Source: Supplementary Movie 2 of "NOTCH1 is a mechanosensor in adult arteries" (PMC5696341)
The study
The authors examine what the NOTCH1 receptor does in endothelial cells exposed to blood flow, using cultured human aortic endothelial cells (HAECs) in flow chambers and mice.

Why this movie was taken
It follows intracellular calcium in a confluent HAEC monolayer treated with siRNA against NOTCH1 (knockdown); Supplementary Movie 1 is the control (siScramble). Cells are loaded with the calcium indicator Oregon Green BAPTA-1 (brighter when calcium rises). Laminar flow (20 dynes per square cm) starts at time 0; flow direction in the image is not stated. Left: fluorescence in false colour, blue low to dark red high, with a red box around one cell. Right: traces drawn over time, apparently for the boxed cell: top, raw fluorescence; bottom, estimated calcium (nM) after photobleaching correction. Widefield images, one per second for 10 min; about the first 25 s were removed (camera saturation). The printed clock runs from 28 to 600 s. Scale bar 20 µm.

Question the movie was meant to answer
How does intracellular calcium behave over time in NOTCH1-knockdown cells under flow, and does it differ between cells?

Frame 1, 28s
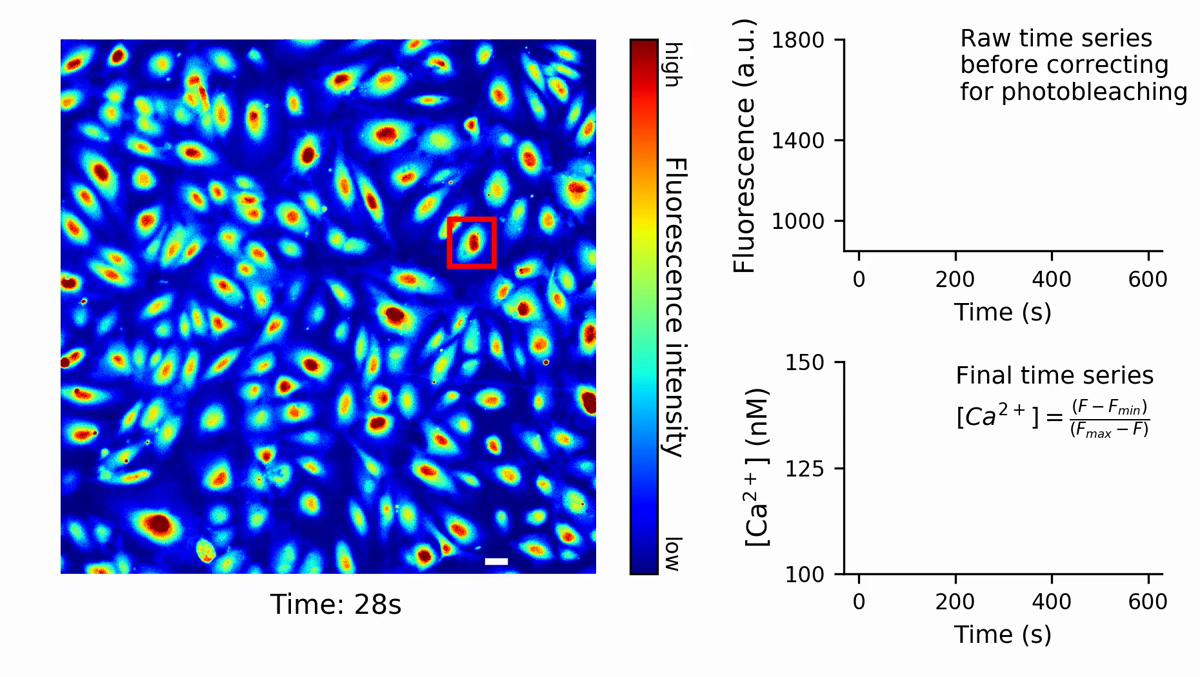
These human aortic endothelial cells form a confluent sheet, like the one lining an artery, and blood flow normally drags on their apical surface. In endothelium generally, shear is sensed by ion channels such as Piezo1, by junctional complexes and through released ATP. Calcium then enters from outside or leaves the ER via IP3 receptors, and pumps such as SERCA and PMCA bring it back down. That calcium drives nitric oxide production and influences junctions and the cytoskeleton. NOTCH1 has been depleted here, so the movie asks whether cells lacking most of this receptor still settle after flow begins or keep signalling, and whether neighbours act alike.

At 28 s the cells are already under shear, and Oregon Green BAPTA-1 signal varies widely between them, the boxed cell being among the brighter ones. With a single-wavelength dye, that spread could reflect dye loading and cell thickness as much as calcium. The peak over each cell's centre probably marks the thick nuclear region, while the thin, dim margins still meet their neighbours. The cells point in mixed directions, as expected, since alignment to flow takes hours. The traces are still empty, and the missing first 25 s may have held the initial calcium rise, so this is not a resting baseline.

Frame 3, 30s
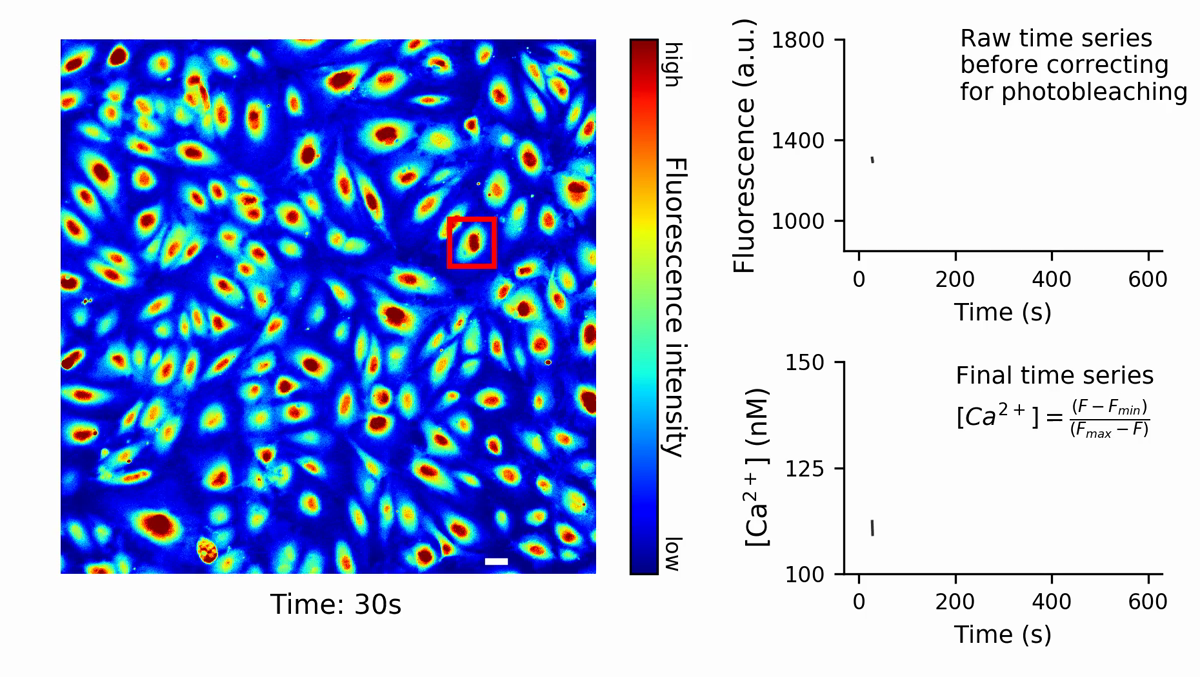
Only a few of these NOTCH1-depleted cells are clearly raising cytosolic calcium half a minute into flow. Almost every cell, and the thin margins between them, brightens in the single second from 28 to 29 s and then stops, and the control movie does the same in that second. Calcium is unlikely to rise in nearly all cells in one step and then hold, so this shared jump is probably an imaging change. After it, a typical cell barely changes by 30 s, while two large cells near the upper edge and a small cell not far from the boxed one keep brightening. In the upper-edge cells the thinner cytoplasm brightens too. That speed fits calcium entering through channels or leaving the ER, and is far too fast for new gene expression.

The boxed cell is not joining in: its first trace segment lies near 110 nM and dips by only a few nM, too brief to call a trend. Neighbours therefore seem to be at different points in their responses, perhaps because their stores or shear sensitivity differ. None of this can yet be assigned to NOTCH1 loss.

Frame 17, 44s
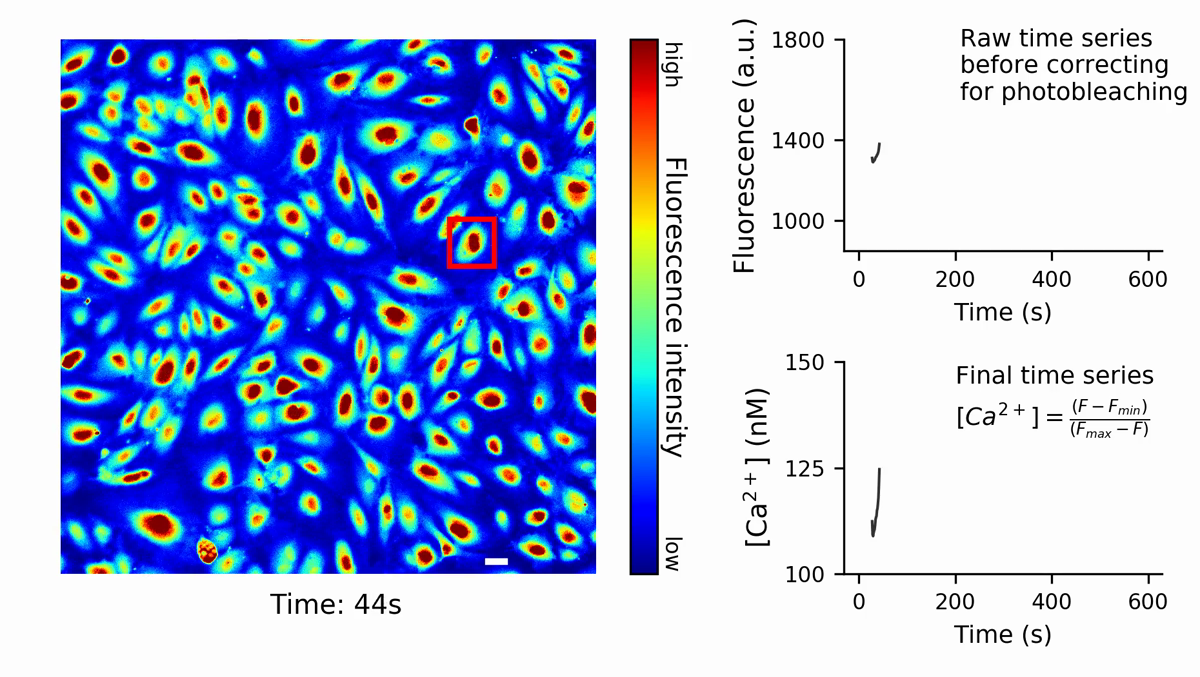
NOTCH1-depleted cells are now raising calcium one after another, and there are many of them: about 40 of some 180 measured cells begin a transient between 31 and 44 s. A first group starts around 31 to 36 s and a second around 40 to 44 s, scattered over the sheet, including a cluster in the lower-central part and a cell about 70 µm from the boxed one. Most other cells hold steady, so these are probably real calcium rises. The large cells near the upper edge have meanwhile lost most of their earlier rise, which suggests that pumps are already clearing it.

The boxed cell starts to climb by about 35 s and reaches about 125 nM at 44 s, growing steeper on the way. Such acceleration would suit IP3-receptor release, where calcium promotes further release, although channel entry remains possible; in pulmonary artery endothelium the shear response depends on calcium entry triggered by released ATP (PMC6297820). Cells less than about 50 µm apart start no closer together in time than any other pair, so the staggering looks like differing thresholds rather than a signal passed between neighbours.

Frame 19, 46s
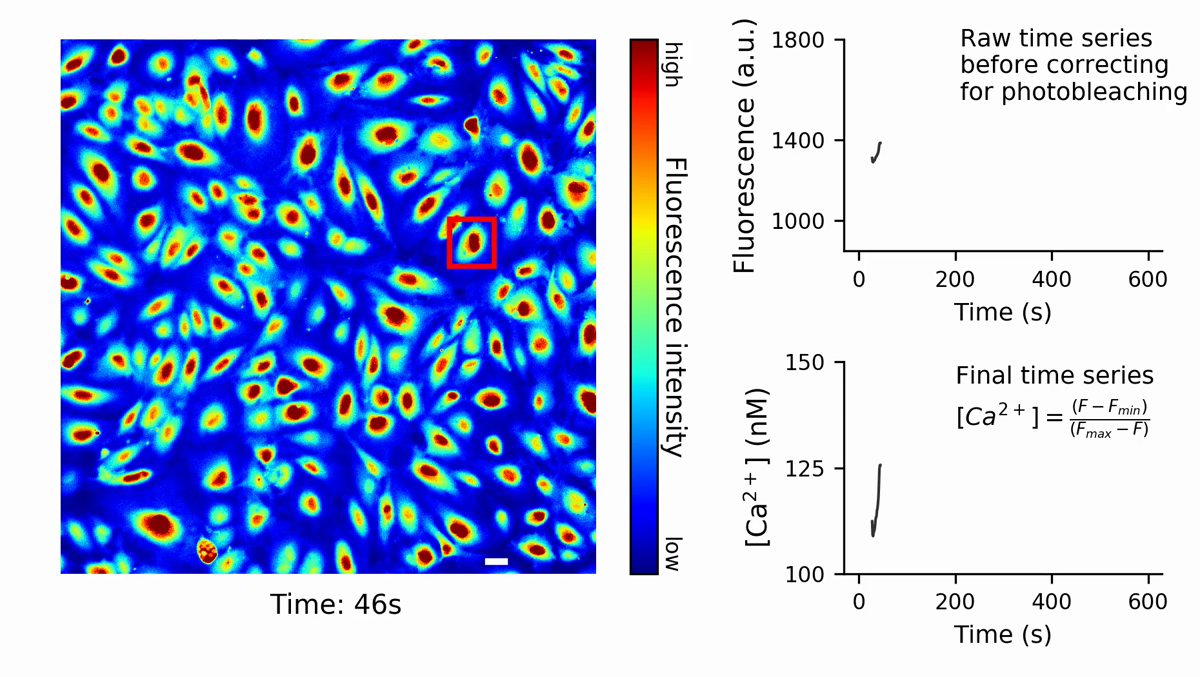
Many of the responding NOTCH1-depleted cells are now at the top of their transients. About a third of the early responders peak at 45 to 46 s, no further cell clearly starts, and a couple have already finished, so across the sheet calcium removal is catching up with supply in cells that started at different times. The boxed cell is slower. Its estimated calcium gains only about 1 nM, to near 126 nM, but the cell itself keeps brightening a little, so supply still slightly exceeds removal.

Dye saturation is an unlikely cause of the slowing, because Oregon Green BAPTA-1 binds calcium with a dissociation constant of about 170 nM (PMC4285738) and should still report further increases here. If IP3 receptors drove the rise, some may be closing, since higher cytosolic calcium inhibits them in other cells; SERCA and PMCA working faster, or weaker channel entry, would also flatten it. Two seconds cannot tell a peak from a pause. I see no spread from the responders to their quiet neighbours, so calcium signalling in the sheet remains patchy rather than collective.

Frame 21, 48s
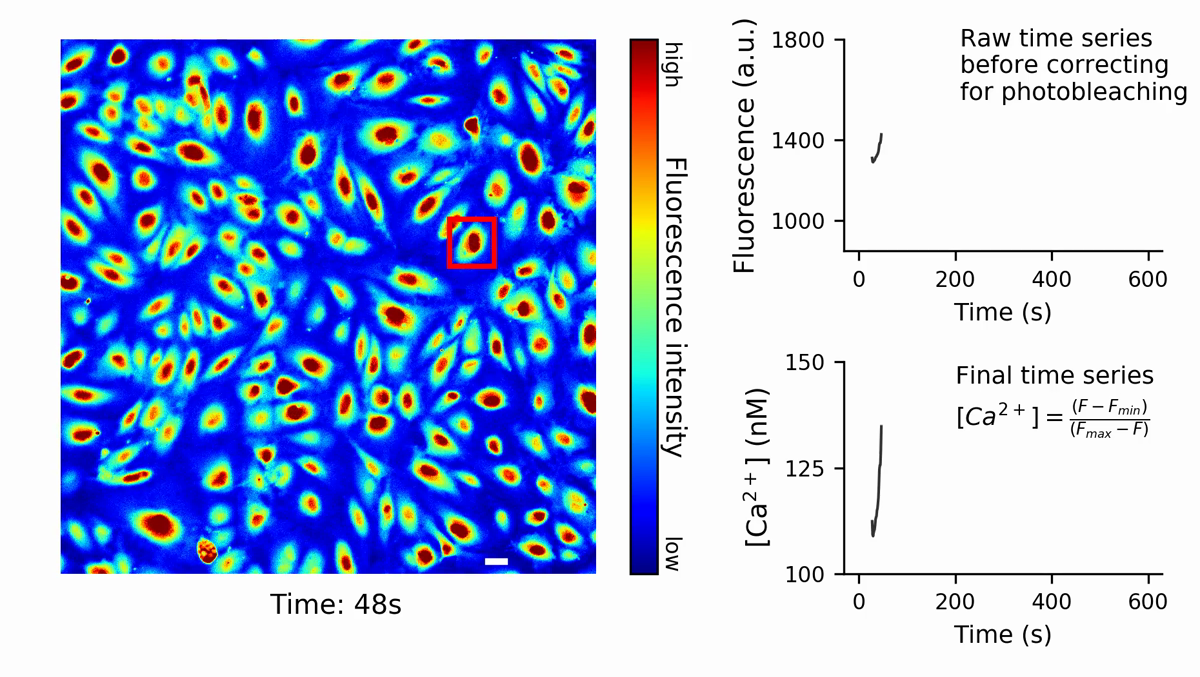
The boxed NOTCH1-depleted cell is still gaining calcium, but much more gently than its trace suggests. The estimate jumps from about 126 nM at 46 s to 129 and then 135 at 48 s. Over the same two seconds the whole field brightens by a similar absolute amount in dim margins and in bright cells alike. A calcium rise would brighten dye-rich cells most, so this shared part is probably background light, and it makes up more than half of the boxed cell's step. Compared with quiet cells of the same brightness, the boxed cell simply continues its steady, slightly slowing climb.

The pause at 46 s and the jump after it are therefore probably not two separate release events. Continued ER release through IP3 receptors or channel entry that still exceeds SERCA and PMCA clearance is enough. The photobleaching correction would not remove a sudden shared change of this kind. No wave front passes between neighbours, and no new cell clearly starts a transient, so the sheet's early burst of responses seems to have recruited nearly all the cells it will.

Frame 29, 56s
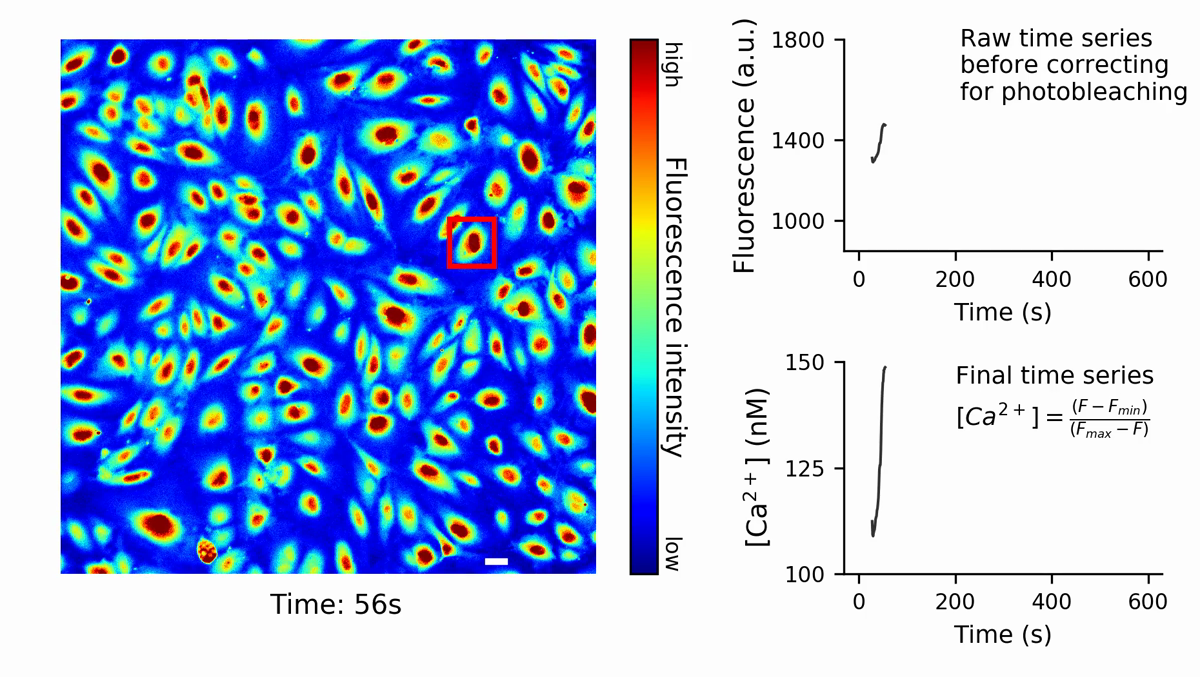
The boxed NOTCH1-depleted cell reaches its peak as calcium removal catches up with supply. Its estimate climbs from 135 nM at 48 s and flattens near 149 by 55 to 56 s, but the whole field, including the thin margins, is brightening together until about 55 s. Relative to quiet cells, the boxed cell peaks at about 52 s and is already slipping by 56 s. Roughly four tenths of its brightening since 30 s is shared in this way, so its own calcium rise is probably nearer 20 to 25 nM than 40. So modest and slow a rise fits partial ER release or sustained channel entry better than emptying of the whole store, with rising pump activity and closing IP3 receptors ending it.

Most of the other early responders recover now: about 30 of 45 transients end between 49 and 56 s, having lasted some 10 to 25 s. SERCA and PMCA therefore clear calcium promptly in these cells. The boxed cell stays high as they fall, so its response is its own in timing, and the sheet's cells remain out of phase.

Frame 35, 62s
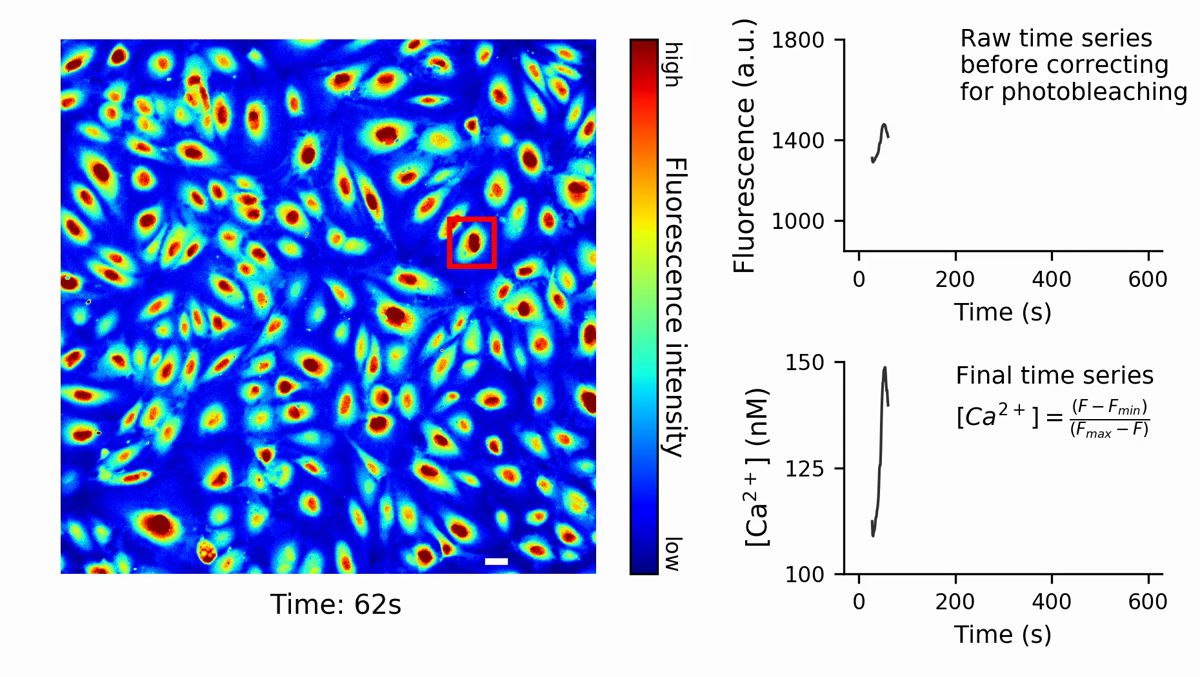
The boxed NOTCH1-depleted cell has passed its peak and is clearing calcium slightly faster than it gains it. Its estimate falls from about 149 nM to roughly 145 by 58 s and 140 by 62 s, but about half of this drop is shared by the whole field, which is now losing the extra background brightness it gained before 55 s. The cell's own recovery is therefore slow, well short of the promptness seen in most of the other early responders. A gradual fall fits SERCA and PMCA only narrowly outpacing a dwindling supply, with IP3 receptors closing slowly or channel entry persisting.

Photobleaching alone should not explain the drop, since the corrected trace falls too. Several more of the early responders finish between 57 and 62 s, and I see no clear new one. The boxed cell has thus produced one distinct transient of its own, longer than those of most cells around it. Whether it returns to baseline or rises again is still open.

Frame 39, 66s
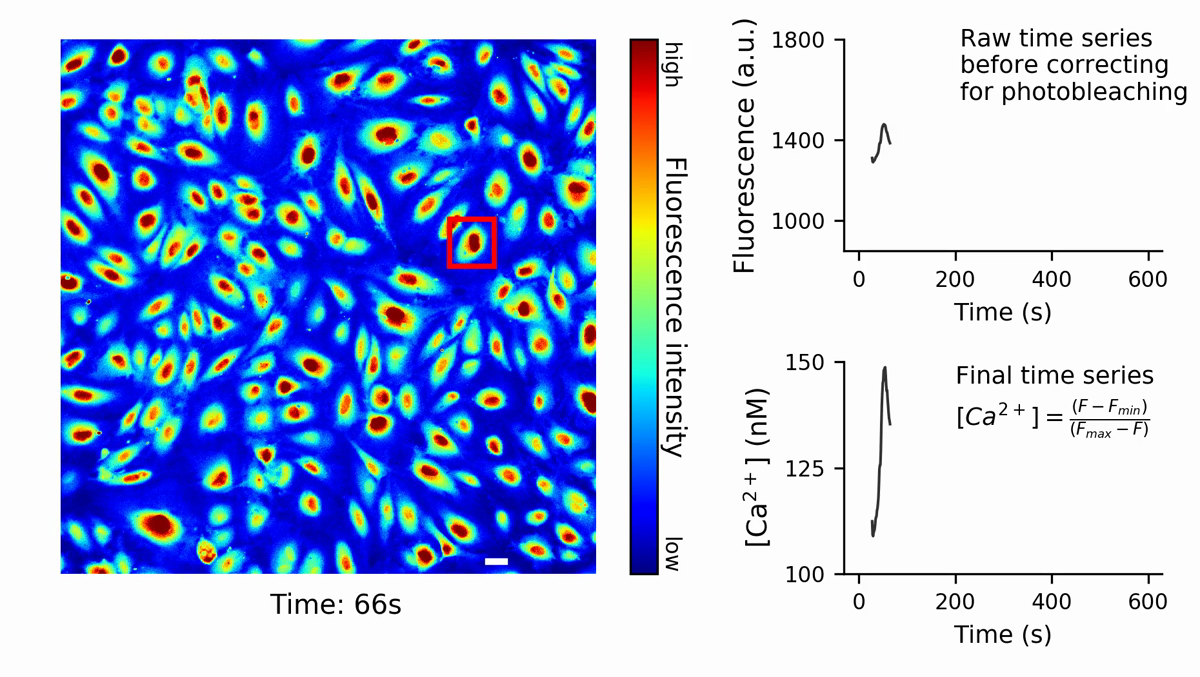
The boxed NOTCH1-depleted cell is close to a standstill between calcium supply and removal. Its estimate slips from about 140 to 135 nM over four seconds, but roughly two thirds of that is the whole field continuing to dim. Compared with quiet cells, the boxed cell loses very little. Slowing would be expected as calcium falls, because SERCA and PMCA work less hard, yet a cell this far above its starting level should still be clearing quickly. Continued channel entry or ER leak is therefore probably holding it up.

Raw fluorescence has lost closer to half its gain, so the apparent residual elevation depends partly on the bleaching correction, although the signal remains above its start even without it.

Nearly all the other early responders have now recovered, and I see no clear new responder or spread from the boxed cell to its neighbours. Its slow recovery thus remains a single-cell event, and whether it will settle or fire again is still undecided.

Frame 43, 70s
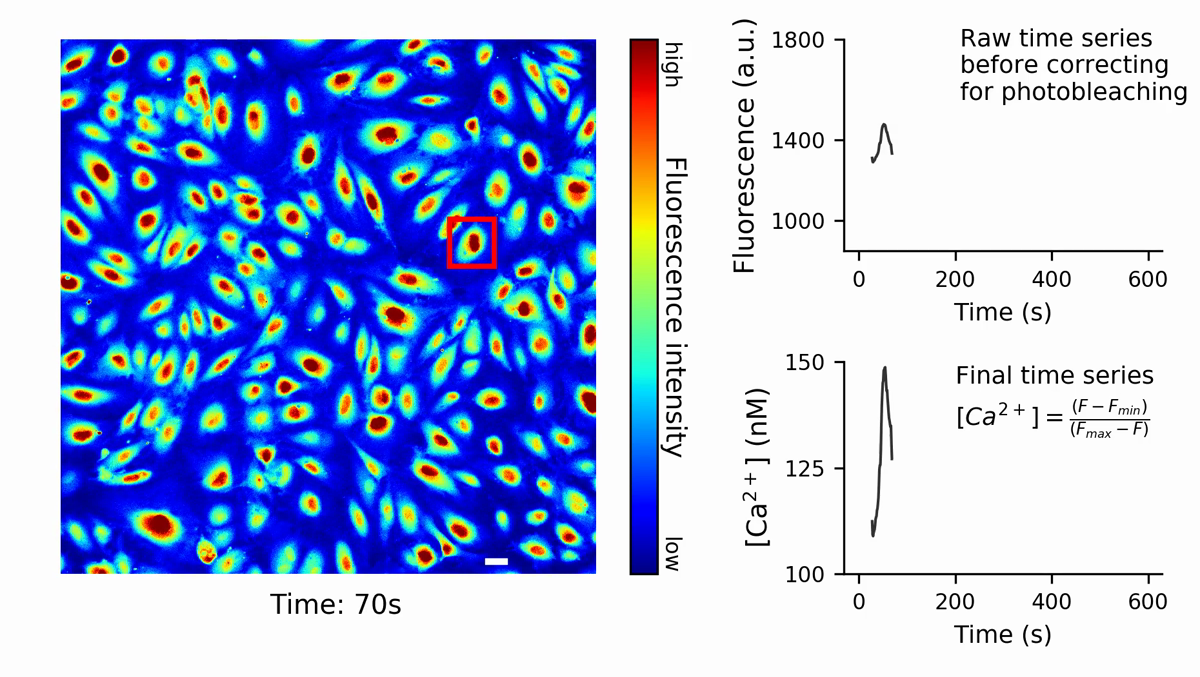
The boxed NOTCH1-depleted cell is still recovering, but unevenly. Its estimated calcium holds near 135 nM until about 68 s, then drops to roughly 131 and 127 nM over the next two seconds, so it has now shed a little over half its rise. This weakens the idea that only slowing pumps were at work at 66 s, because pumps slowing as calcium falls would not give a hold followed by a faster drop. A brief remaining supply from channel entry or ER release, which then weakened and left SERCA and PMCA to dominate, would fit better.

About half of the last drop is not calcium, because the whole field dims by a similar amount in bright cells and in thin margins, reversing the shared brightening seen from 46 to 55 s. The rest is the cell's own, and relative to quiet cells it really does fall faster after about 67 s. I see no clear new responder, so the sheet offers no sign of another round of signalling yet.

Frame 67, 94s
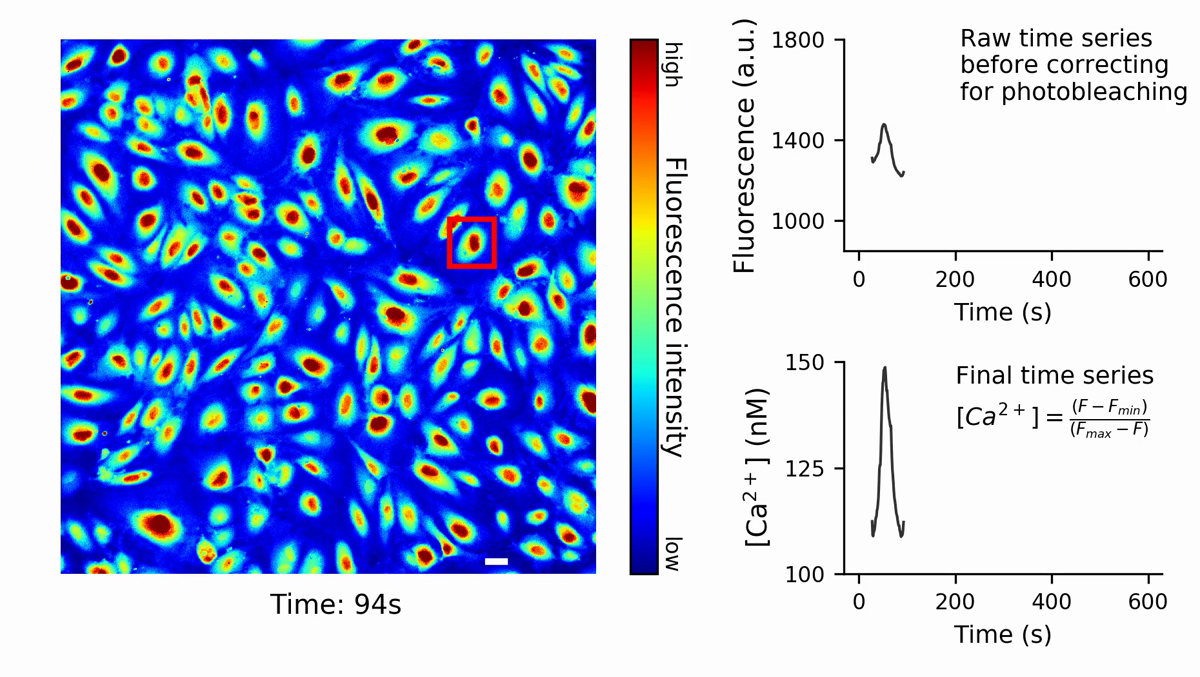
The boxed NOTCH1-depleted cell has now completed its transient. Its estimated calcium falls from about 127 nM at 70 s to 120, 115 and 112 nM at four-second steps, then flattens near 109 nM by 90 s, close to its first plotted values. The steadily shrinking steps suit SERCA and PMCA clearing calcium with little new supply, because pumping slows as calcium falls. The earlier hold near 135 nM was therefore probably a short interruption. The recovered level depends on the bleaching correction, since raw fluorescence ends below its start, and it need not be the cell's pre-flow resting level.

By 94 s the estimate turns up by about 3 nM, but the whole field brightens together from 91 s, margins included, and the boxed cell gains nothing beyond it. No new calcium rise has begun in this cell.

A cell about 50 µm from it does respond: its signal starts up near 84 s, peaks at 90 s and is still raised at 94 s. Because it starts as the boxed cell recovers, and without a visible wave between them, the two cells look out of phase rather than coupled.

